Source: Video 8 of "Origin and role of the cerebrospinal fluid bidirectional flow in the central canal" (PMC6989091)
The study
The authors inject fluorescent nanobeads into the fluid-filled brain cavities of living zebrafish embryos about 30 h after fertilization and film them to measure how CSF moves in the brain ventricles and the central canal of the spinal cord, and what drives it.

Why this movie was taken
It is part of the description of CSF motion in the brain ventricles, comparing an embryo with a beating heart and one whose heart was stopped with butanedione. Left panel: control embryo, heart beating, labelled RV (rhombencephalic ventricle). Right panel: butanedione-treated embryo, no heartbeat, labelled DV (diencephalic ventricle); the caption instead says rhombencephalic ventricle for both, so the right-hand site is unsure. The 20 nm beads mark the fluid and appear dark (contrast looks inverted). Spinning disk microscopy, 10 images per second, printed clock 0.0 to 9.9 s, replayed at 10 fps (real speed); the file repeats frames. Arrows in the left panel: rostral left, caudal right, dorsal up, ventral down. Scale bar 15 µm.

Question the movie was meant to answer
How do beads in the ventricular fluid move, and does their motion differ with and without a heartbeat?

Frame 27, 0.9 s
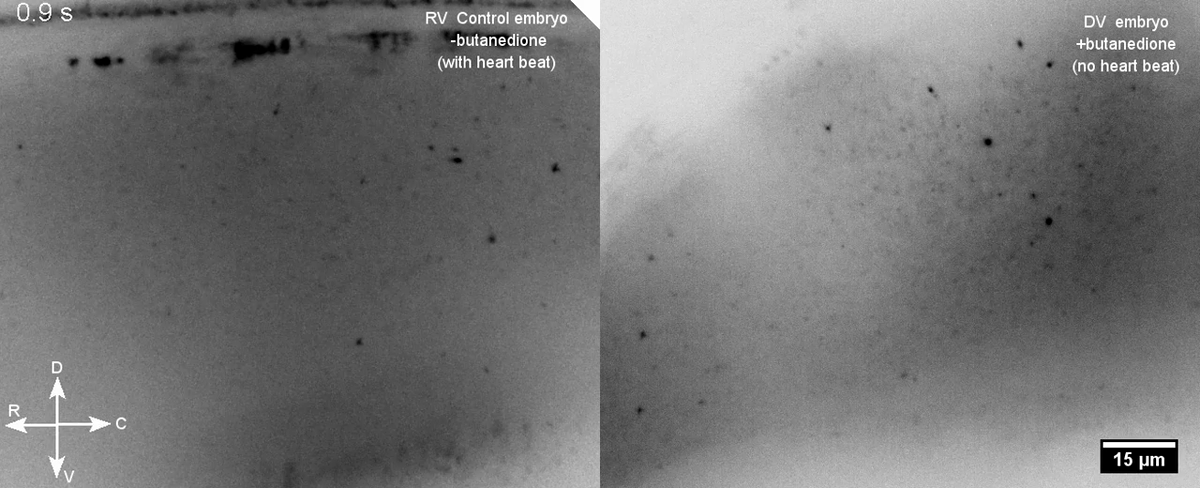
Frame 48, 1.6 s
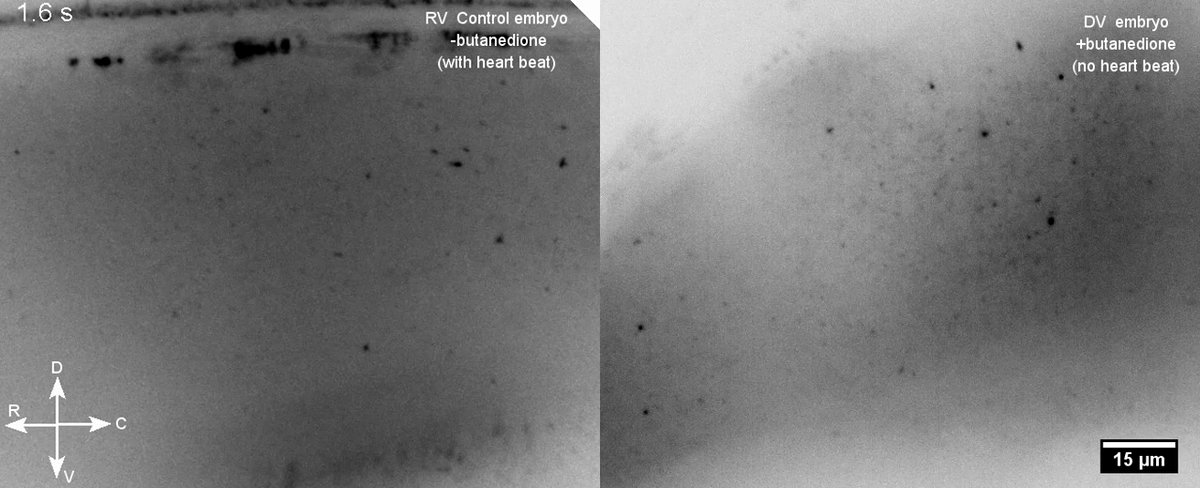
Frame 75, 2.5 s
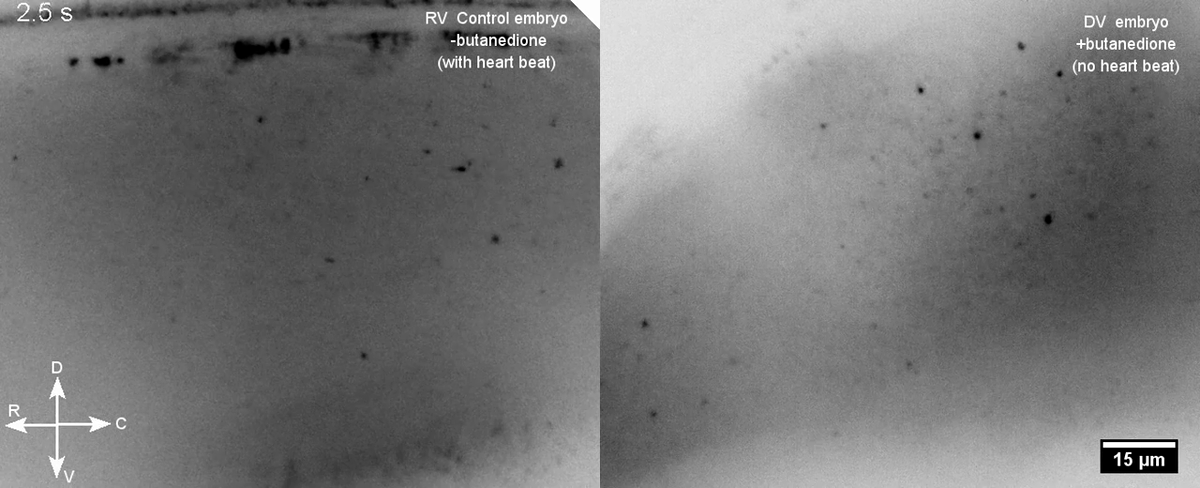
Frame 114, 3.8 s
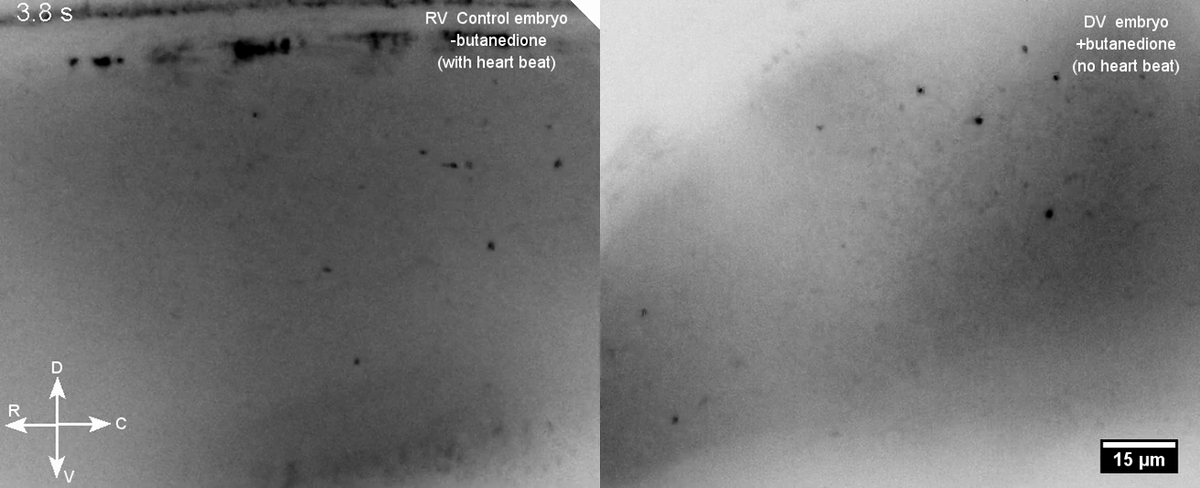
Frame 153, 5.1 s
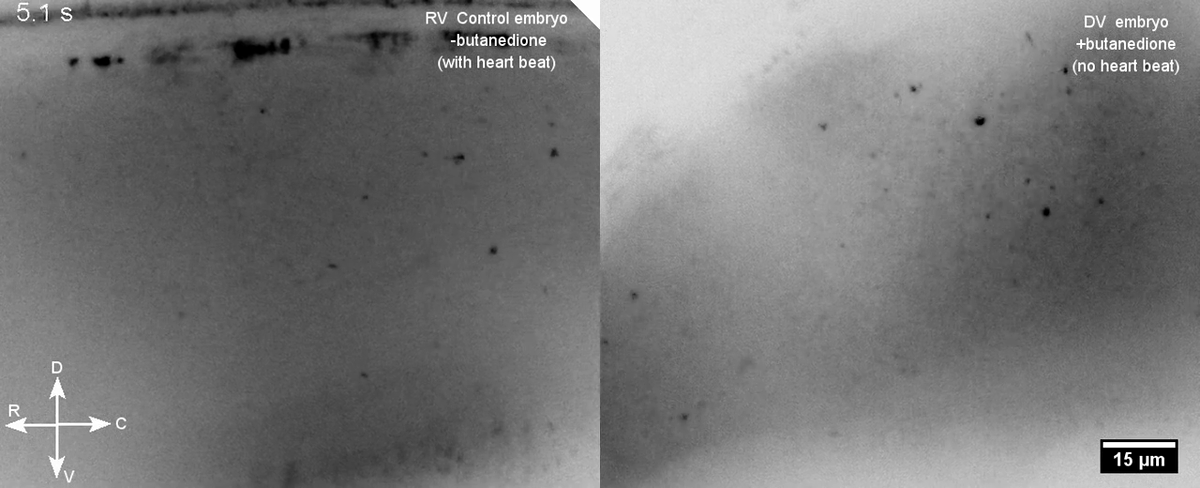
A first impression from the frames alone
A local, directed CSF current persists without a heartbeat. Seen: in the embryo with a stopped heart, a few bead clusters at this end keep a nearly constant heading for seconds. Two of them cover roughly 13 and 20 µm, while clusters about 10 µm farther into the lumen mostly wander. Known: a cluster that only diffuses loses its heading from step to step. Inference: something other than the heart moves fluid here. Candidates are a few motile cilia, relaxation of the injected volume or a leak at the injection site, fluid secretion or absorption by the neuroepithelium, or convection from heating. Brain cilia were reported not to beat at 27 h, so motile cilia would be unexpected here.

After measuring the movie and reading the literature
Local brain fluid current without a heartbeat
In the one filmed zebrafish embryo whose heart had been stopped, 10 of 25 tracked beads at one end of a brain cavity travelled farther than random jiggling readily allows, against 13 of 140 elsewhere in that cavity, so something other than the heartbeat moves fluid there; what does so was not tested.

Not testable with this material: whether cilia drive the motion, whether it recurs in other stopped-heart embryos, and whether it fades after injection. One treated embryo was filmed for 10 s.

At about 30 h the zebrafish brain ventricles are described as fluid in which beads mostly jiggle, rocked by the heart. The first reader saw bead clusters in the stopped-heart embryo that kept a heading.

That is confirmed. At the margin end, 10 of 25 tracked beads exceed what diffusion readily allows, against 13 of 140 in the rest of the cavity, close to the 7% simulated for diffusion. One cluster covers 19 µm in 8.7 s; no simulated set of diffusing beads matched it. The contrast survives removal of the longest tracks. Tissue is static and the 2 Hz heartbeat visible in the control is absent.

The evidence has limits. Fifteen of 25 margin beads do not stand out, some nearby beads do not drift, neighbours agree only weakly, and image correlation sees flow in few tiles. The region was chosen after viewing. The control panel is a poor negative because heart motion masks drift there, and parts of it keep direction over 2 s.

The pattern is curved, not one heading: upper beads go left and up, ventral beads go right. The ventral limb rests on few tracks. A drain at the upper-left margin fits better than a vortex, but barely better than a plain gradient, and misses the ventral limb.

In Video 10, another embryo with the heart not reported stopped, beads at the ventral end of the diencephalic/mesencephalic ventricle move steadily toward the floor, while the bulk nearby is close to diffusive. The paper reports few motile cilia and unidirectional flow in the ventral passage. I therefore favour local ciliary pumping at an opening or recess (about 0.5), by inference. A leak or slow equalisation after injection is the main rival (about 0.25).

Figure 7 and the reporting form were opened and do not show ventricular beads with the heart stopped. Fame et al., same stage and drug, report no beating brain cilia at 27 h and lost directional exchange between ventricles; a local current surviving the drug is what is left as new, in one embryo. Olstad et al. was not opened, so novelty is not secured.

Decisive next: fast cilia imaging at this site, more treated embryos, cilia mutants, and known delays after injection.

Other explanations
1) Leak at the injection hole, slow relaxation, or pressure difference after injection: about 0.25. For: beads were injected into the diencephalic ventricle; main motion is towards one margin. Against: usual 1-h wait (not stated for this embryo); opposed limbs about 30 µm apart are not a simple outflow; no visible decay in 10 s. Not excluded.
2) Secretion, absorption or an osmotic/drug effect of butanedione: about 0.1. Against: focal rather than spread along walls. Untested.
3) Beads attached to or moved by tissue: about 0.05. Against: several separate beads on a smooth curved pattern; margin static.
4) Heating convection: about 0.02. Own order-of-magnitude estimate, not a tool result: 0.1 K over 100 µm gives about 0.03 µm/s.
5) Residual heart or muscle motion: about 0.02. Against: no line near 2 Hz.
6) Diffusion, mislinking, video artefact: about 0.01. Against: simulation and permutation; beads followed by eye.
Remainder: none of these, about 0.05.

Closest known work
Nearest opened: PMC6989091 (source). Same: at 30 hpf, slow cilia-driven flow into the ventral passage (Video 10) and vortices in the central canal. Different: it calls the ventricle mostly Brownian and does not describe local ventricular flow with the heart stopped. Left as new: only that, in one embryo.
PMC4915066 (Fame 2016, opened, passages): same stage and drug; bulk movement between ventricles partly heart-dependent, directionality abolished by butanedione; no beating brain cilia at 27 hpf. Different: bulk transfer, not local bead paths.
PMC12344991 (2025 model, opened, passages): wall cilia give vortices, the heart gives pulsation. Different: simulation.
PMC6345627 (Olstad 2019) and PMC8524669 (D'Gama 2021): NOT opened, ids from a reference list; either could already contain this case.

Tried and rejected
Tissue drift (<=0.3 px) and residual heartbeat (control panel as positive control, 2.02 Hz). Diffusion, and dependence on long tracks. Closed vortex or rigid rotation (AIC 193, 196) fit worse than a sink (175). Image-correlation velocimetry: control shift of 1.0 recovered as 0.82 in x, with a spurious -0.24 in y; mostly null here. Image correlation on Video 10 was inconclusive; tracking resolved it. My tracker found no directedness in Video 10's RV ventral path (0 of 28 tracks >6), so it did not reproduce the published fast flow there, and its null results for fast flow carry little weight. A clean control-panel test, with the heartbeat subtracted, was not run within the call limit. The U-turn's rightward limb rests on few tracks: 4 in the y 385-425 band, at least one of them not drifting.

